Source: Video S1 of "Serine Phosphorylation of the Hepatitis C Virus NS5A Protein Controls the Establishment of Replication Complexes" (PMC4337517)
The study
The authors mutate serine 225 of the viral protein NS5A, a phosphorylation site, to alanine (S225A, cannot be phosphorylated) or aspartic acid (S225D, mimics phosphorylation) in the JFH-1 virus, and examine virus replication and where NS5A sits in human hepatoma (Huh7) cells.

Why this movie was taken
It is one of three live-cell confocal movies of cells carrying virus whose NS5A is tagged with Emerald-GFP (green, reports NS5A). The set covers wild type, S225A and S225D; from the file order this one is probably wild type, but neither the caption nor the frames say so. Single panel. Thin white lines are drawn on the image; they are not labelled. The printed clock runs from 0.0 to 3.7 min over 201 frames, so about 1.1 s per frame. Scale bar 10 µm.

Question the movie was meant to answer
How, if at all, do NS5A-positive structures move in the cell, for comparison between the viruses?

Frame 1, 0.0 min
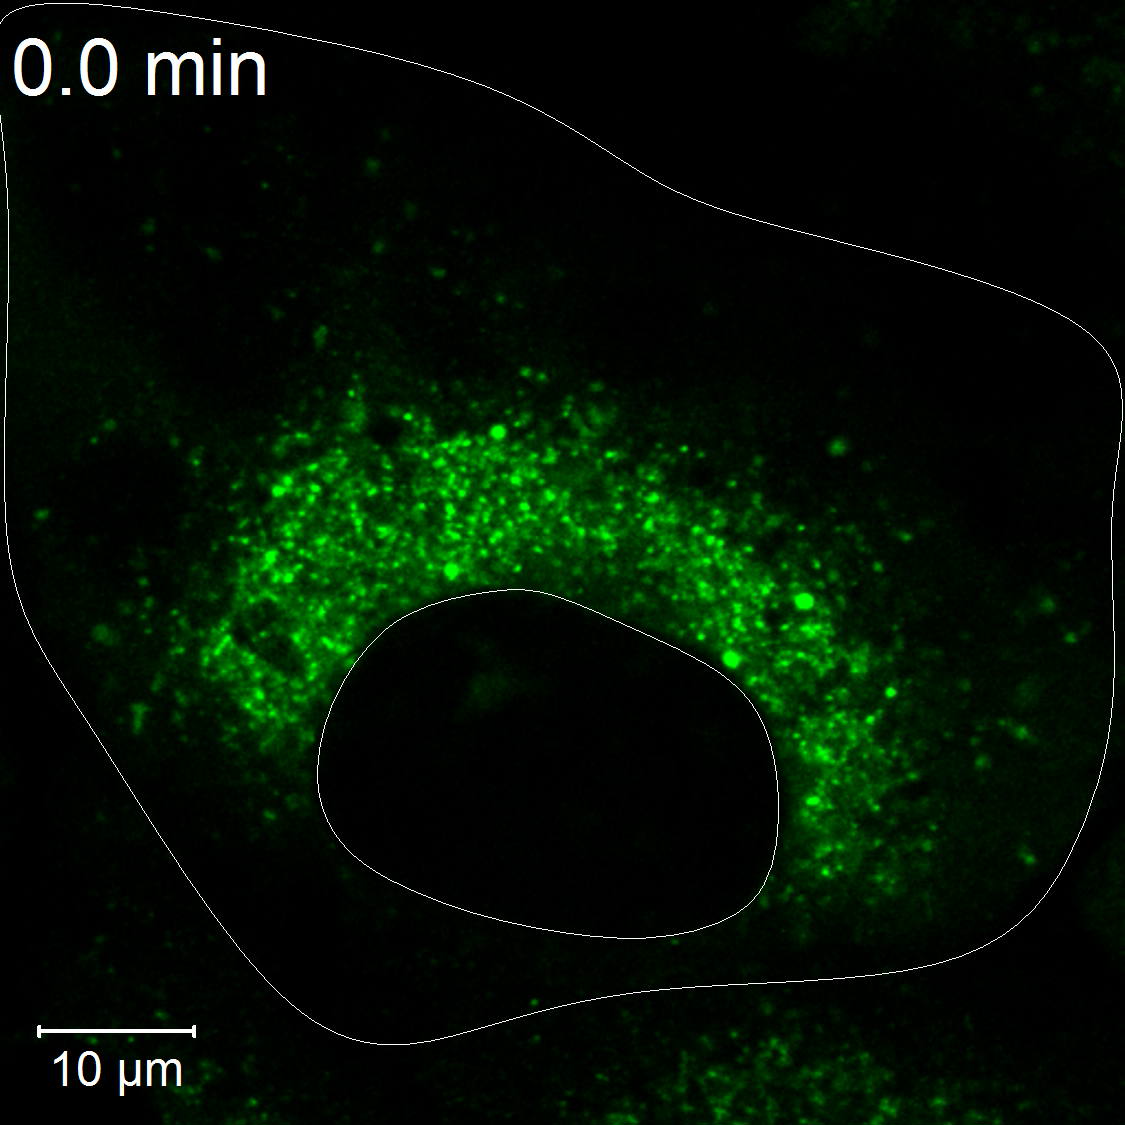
This human hepatoma cell is carrying hepatitis C virus whose NS5A is fused to Emerald-GFP, so the signal reports where NS5A sits. NS5A has no enzymatic activity of its own; an amphipathic helix anchors it to ER-derived membranes, where it works with the viral polymerase and host lipid kinases in replication complexes, and near lipid droplets it helps deliver RNA for particle assembly. In other studies, some NS5A structures travel along microtubules while larger ones stay almost still. Phosphorylation, including at serine 225, may tune which of these jobs NS5A does, and this probably wild-type cell would set the baseline for the mutants.

At the start, NS5A is already well established in the cytoplasm. Hundreds of small puncta crowd into a crescent around one side of the nucleus, probably where ER-derived membranes are concentrated, while the nucleus (apparently the inner outline) is nearly empty, as expected for a membrane-bound protein. A few rounder bodies about 1 µm across could be clustered replication membranes or NS5A-coated droplets; without a lipid or RNA marker, neither can be confirmed. Sparse, dimmer puncta reach the outer cytoplasm, so NS5A is not confined to the crescent. One still frame cannot show which structures move.

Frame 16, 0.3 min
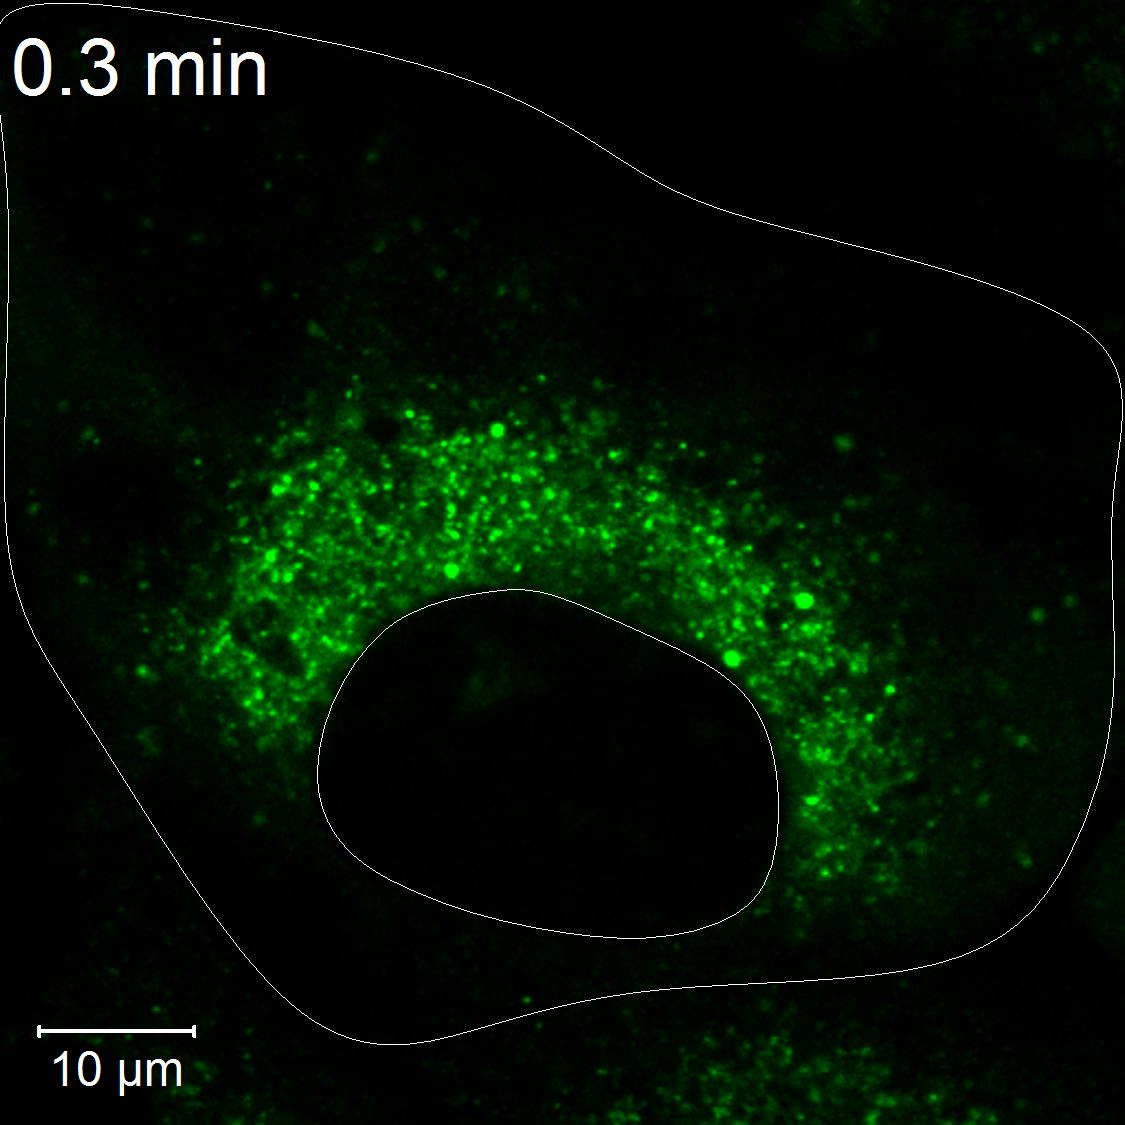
The infected cell carries one NS5A structure inward over several micrometres while most of its NS5A stays in place, a first sign of two mobility classes. A blurred body between the cell margin and the crescent's end moves about 3.5 µm toward the crescent in the first 11 s or so, along a fairly straight path, and then almost stops. It is fastest at the start, near 0.6 µm/s. A run like this fits dynein-driven transport on a microtubule better than jostling, although a pulled ER tubule could also carry it. It sharpens as it goes, so it is probably also rising or sinking into the thin confocal slice.

The roughly 1 µm bodies beside the nucleus and within the crescent barely move over the same 17 s. They are probably tethered to, or embedded in, the dense ER-derived membrane network, and their size would also slow diffusion. The crescent keeps its outline, while its fine puncta rearrange only locally.

In the outer cytoplasm, a dim body beyond the crescent drifts only about half a micrometre, which fits moving ER or cytoplasm. Smaller puncta there fade or appear, probably by crossing the slice rather than by loss or formation of NS5A structures.

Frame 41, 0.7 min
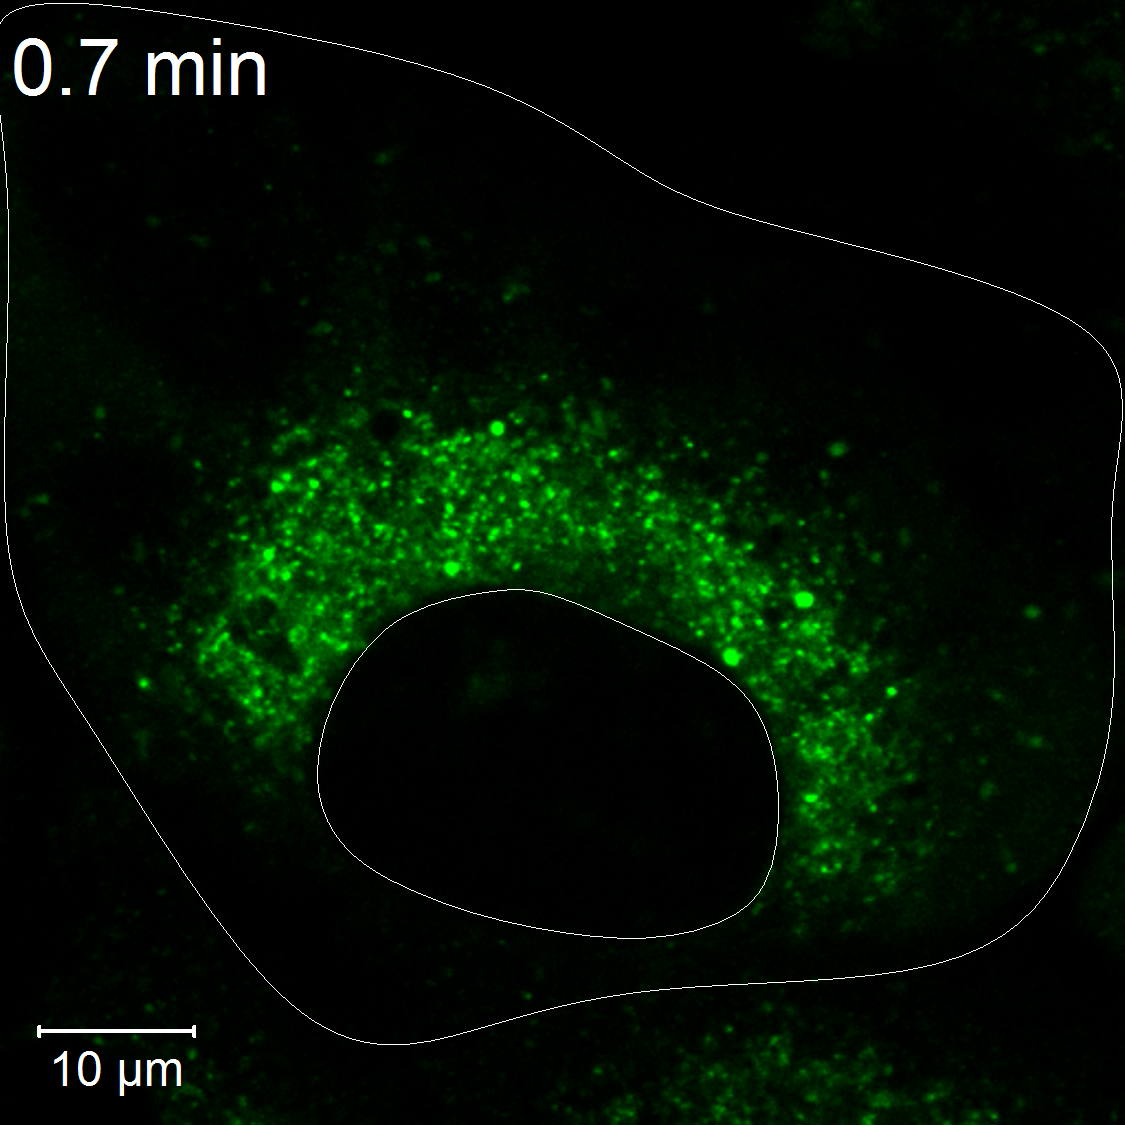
The infected cell keeps its NS5A in the same two states: held in place near the nucleus, and loosely moving in the outer cytoplasm. Over about 28 s, the four largest bodies stay within roughly 0.2 µm of where they were, strengthening the case that they are tethered, though size alone could also slow them. The fine puncta of the crescent reshuffle without spreading outward.

The punctum that ran in toward the crescent's end does not continue into it. It brightens, probably as it settles in the focal slice, creeps about 0.8 µm back outward over some 15 s, then steps about 0.8 µm inward again within 3 to 4 s. Such short reversals suit cargo held by opposing motors, or a loose tether.

Farther out, the dim body beyond the crescent drifts another half micrometre or so. Faint puncta on the opposite flank share a small bias of about 0.3 µm, but their individual paths scatter, so moving ER or cytoplasm could explain only part of their motion; the still perinuclear bodies argue against drift of the whole sample.

Round, NS5A-poor spaces persist in the crescent, perhaps lipid droplets or vacuoles displacing the labelled membranes. No long directed run is evident in this stretch.

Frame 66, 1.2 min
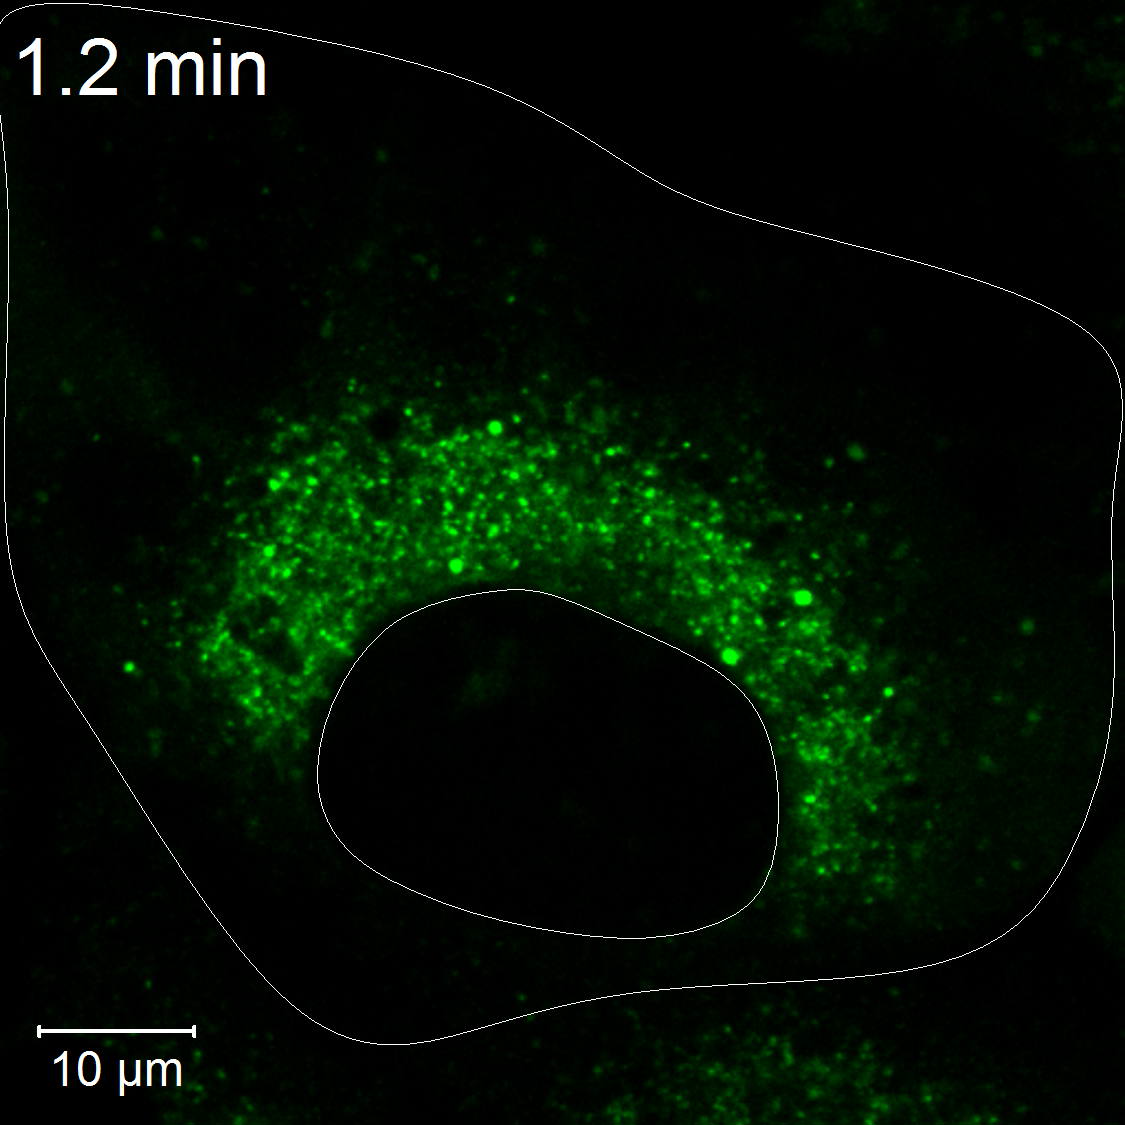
The NS5A punctum off the crescent's end now makes quick outward hops, each followed by a partial recoil. After a few still seconds it moves about 1.8 µm outward in 3 to 4 s, near 0.5 µm/s, and within the next 7 s slips back by about 1 µm. A second, smaller outward hop and recoil follow, and it then nearly stalls, about 1.4 µm from its start after roughly half a minute. The hop speed fits microtubule transport better than jostling. The recoils suggest an elastic tether or a contest between opposing motors; without a microtubule marker, a tug from moving ER remains possible.

In the outer cytoplasm, the dim body beyond the crescent continues outward by about another micrometre, while a dim body nearer the cell margin shifts a similar distance in a different direction. These differing paths weaken my earlier idea of a shared flow, at least across this region.

Three of the four large perinuclear bodies stay within about 0.2 µm, and the fourth creeps only 0.3 to 0.4 µm, so they are probably still tethered. The crescent keeps its shape and its NS5A-poor spaces, so most NS5A remains held near the nucleus.

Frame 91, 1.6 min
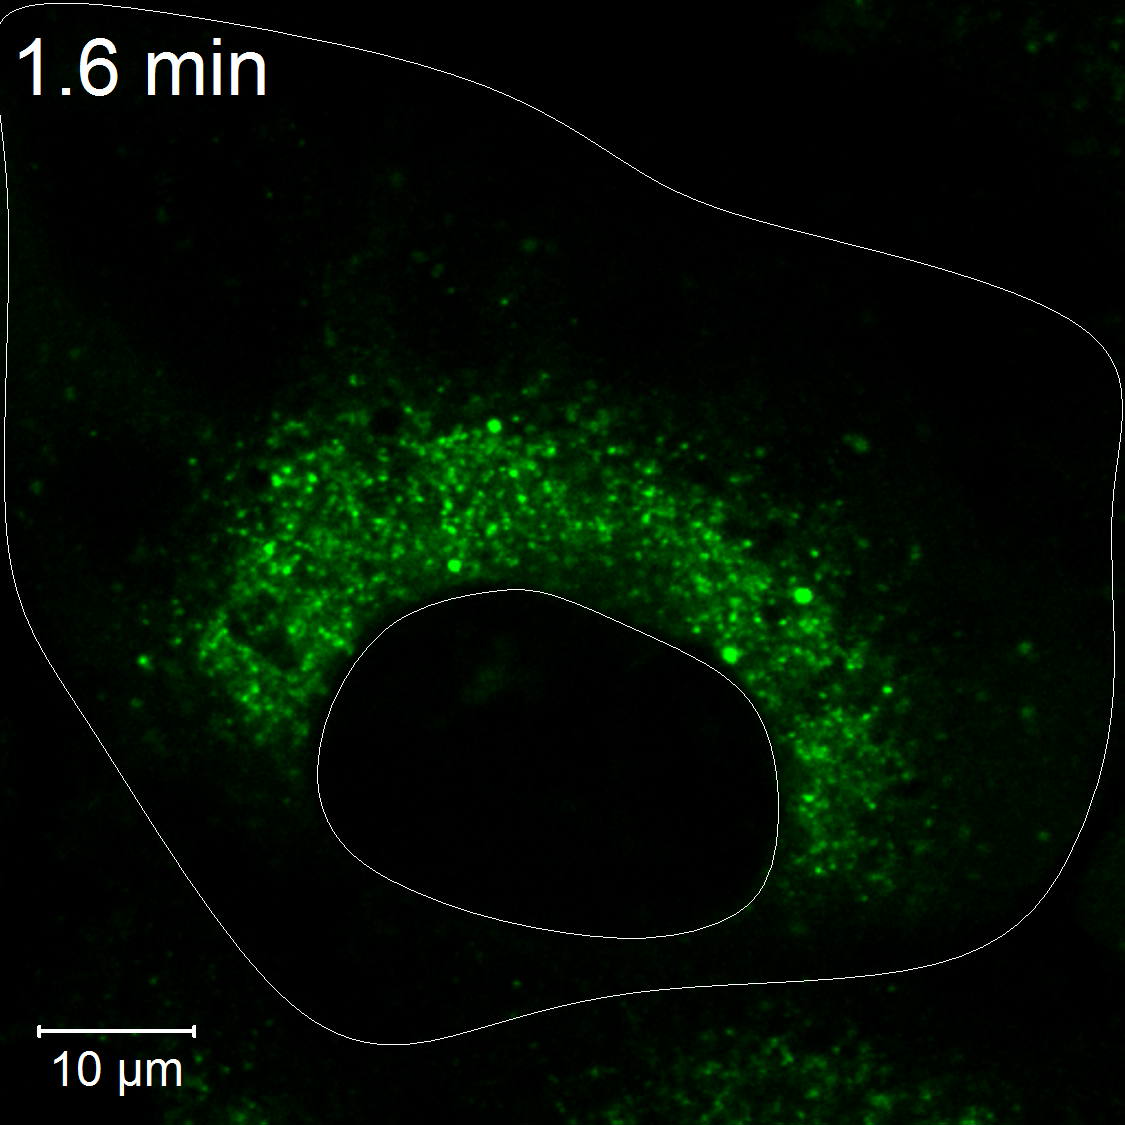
The punctum off the crescent's end has switched from a stall to runs with reversals, so its earlier outward hop was not the start of steady export. It holds still for roughly 10 s, moves almost 1 µm back toward the crescent, then about 1.4 µm sideways around the crescent's end. After another pause it doubles back about 2 µm in some 4 to 5 s, ending only about 1 µm inward of where it began, assuming this is one punctum throughout.

Pauses broken by bursts of at least 0.4 µm/s suit cargo carrying opposing motors, probably kinesin and dynein, or switching between microtubules, better than diffusion alone. A sliding ER tubule could still carry it. Nearby crescent structures do not share these turns, so broad flow is unlikely.

In the outer cytoplasm, the dim bodies still drift about 0.5 to 1.3 µm in differing directions. All four large perinuclear bodies stay within 0.2 µm, including the one that crept before, so NS5A mobility remains the exception.

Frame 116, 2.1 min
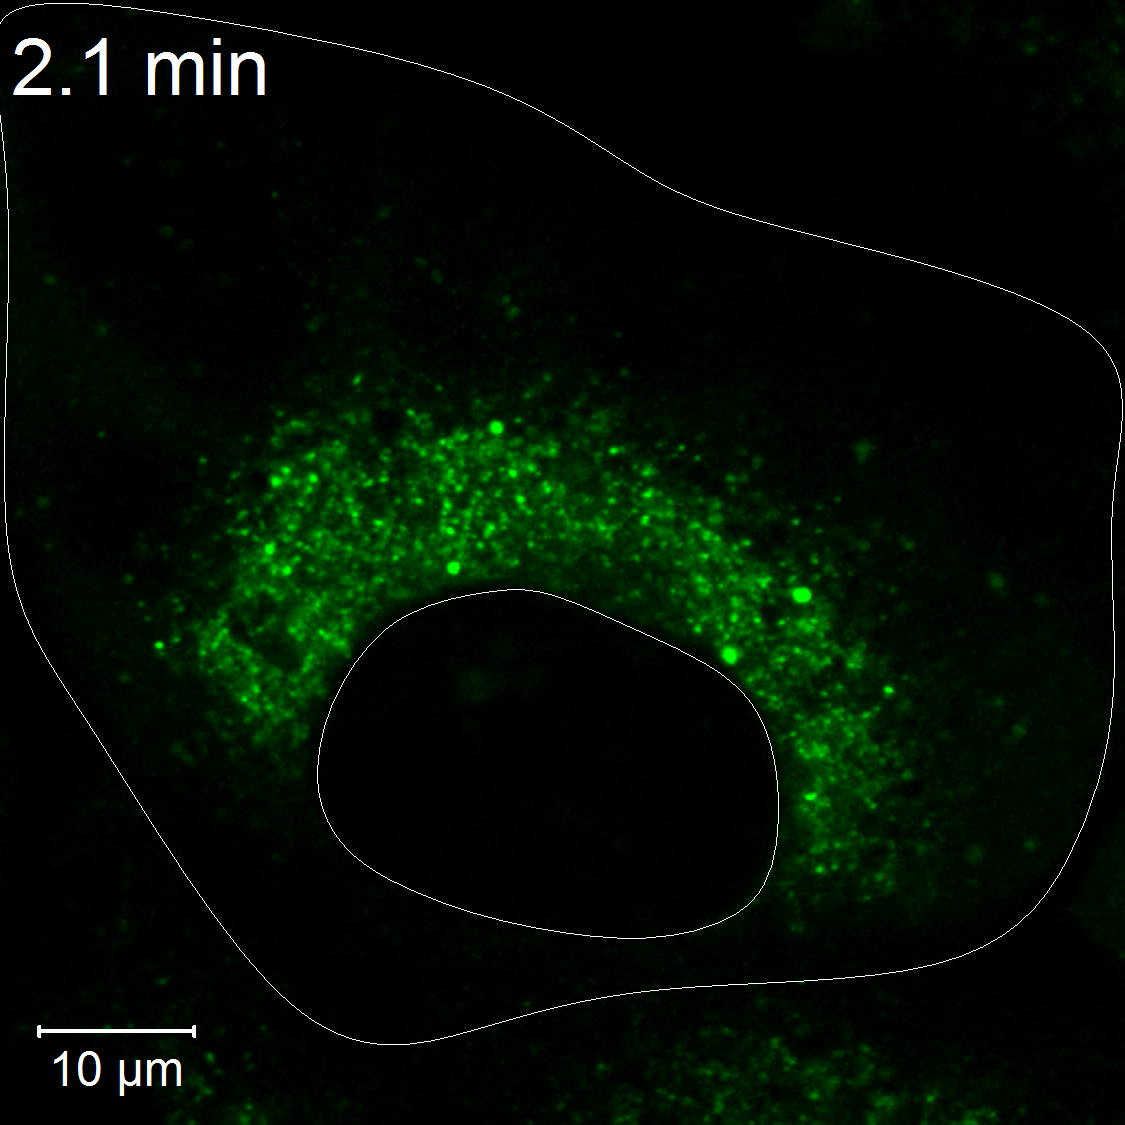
A dim NS5A body near the cell margin breaks into a directed inward run. It lies beyond the crescent's other flank from the punctum followed so far. After hovering in place, it moves about 2.6 µm in 5 to 6 s, near 0.5 µm/s, pauses for roughly 10 s, then sets off again on a new heading. By the end it is over 4 µm from where it was, and about 2 µm nearer the crescent's edge. Run, pause and turn at this speed fit motor transport, perhaps by dynein, with a switch of microtubule; the motor and track are unlabelled, and a moving ER tubule could still carry it.

The mobile punctum off the crescent's end does the opposite, changing from bursts to a slow creep. Over about half a minute it moves some 1.4 µm back toward the crescent in small steps, averaging only 0.05 µm/s. Free motor transport is a poor fit for this stretch; it is probably carried by ER or cytoplasm, or hauled against a tether.

The four large bodies stay within about 0.2 µm, and the crescent keeps its outline and NS5A-poor spaces. A faint, blurred patch within the nuclear outline shifts by less than 1 µm; it is probably out-of-focus NS5A above or below the nucleus, not nuclear protein.

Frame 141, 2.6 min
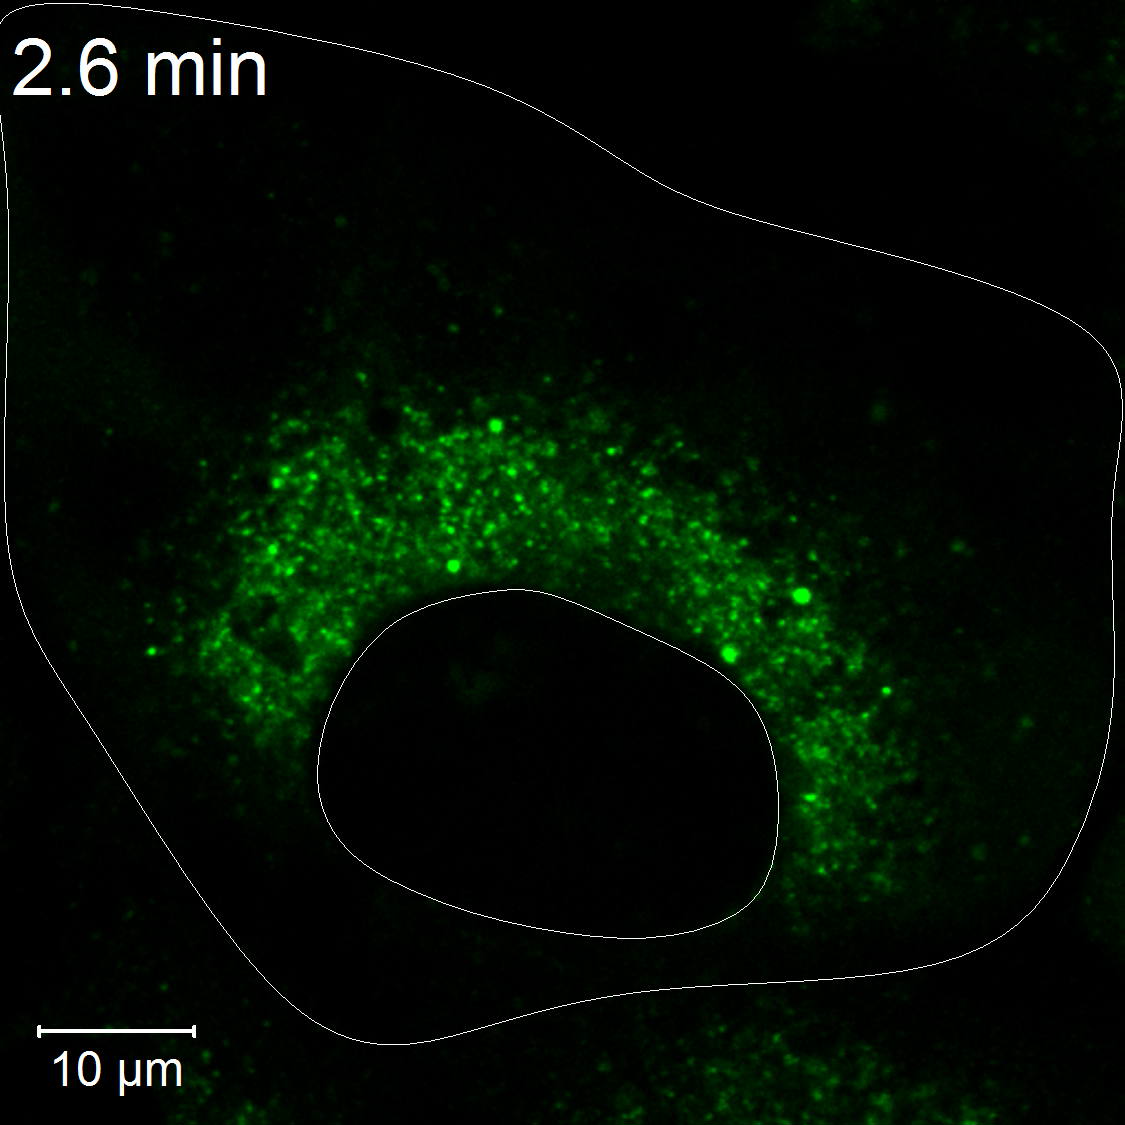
The cell carries the dim NS5A body that left the margin region farther in, while its main NS5A pool stays put. It moves another 3.4 µm or so, around and toward the crescent's outer edge, then stops and hovers for the last several seconds. Its whole journey is about 7.5 µm in some 43 s, roughly 0.17 µm/s including pauses, and brings it nearly 4 µm closer to the crescent. Such a sustained trip suits motor-driven transport better than random jostling, although its carrier is not labelled.

Nearby, the dim body beyond the crescent travels about 2.5 µm outward, mostly in the last 12 s or so, its largest displacement so far. The two bodies move in different directions at about the same time, so independent transport explains them better than one flow.

The mobile punctum off the crescent's end loses its inward bias and slips back outward by only 0.6 to 0.7 µm over about half a minute. A slow reversal like this fits a loosely tethered structure shifting with ER or cytoplasm, although opposing motors in near balance could look similar.

The four large bodies stay within 0.2 µm and the NS5A-poor spaces persist, so perinuclear retention is unchanged.

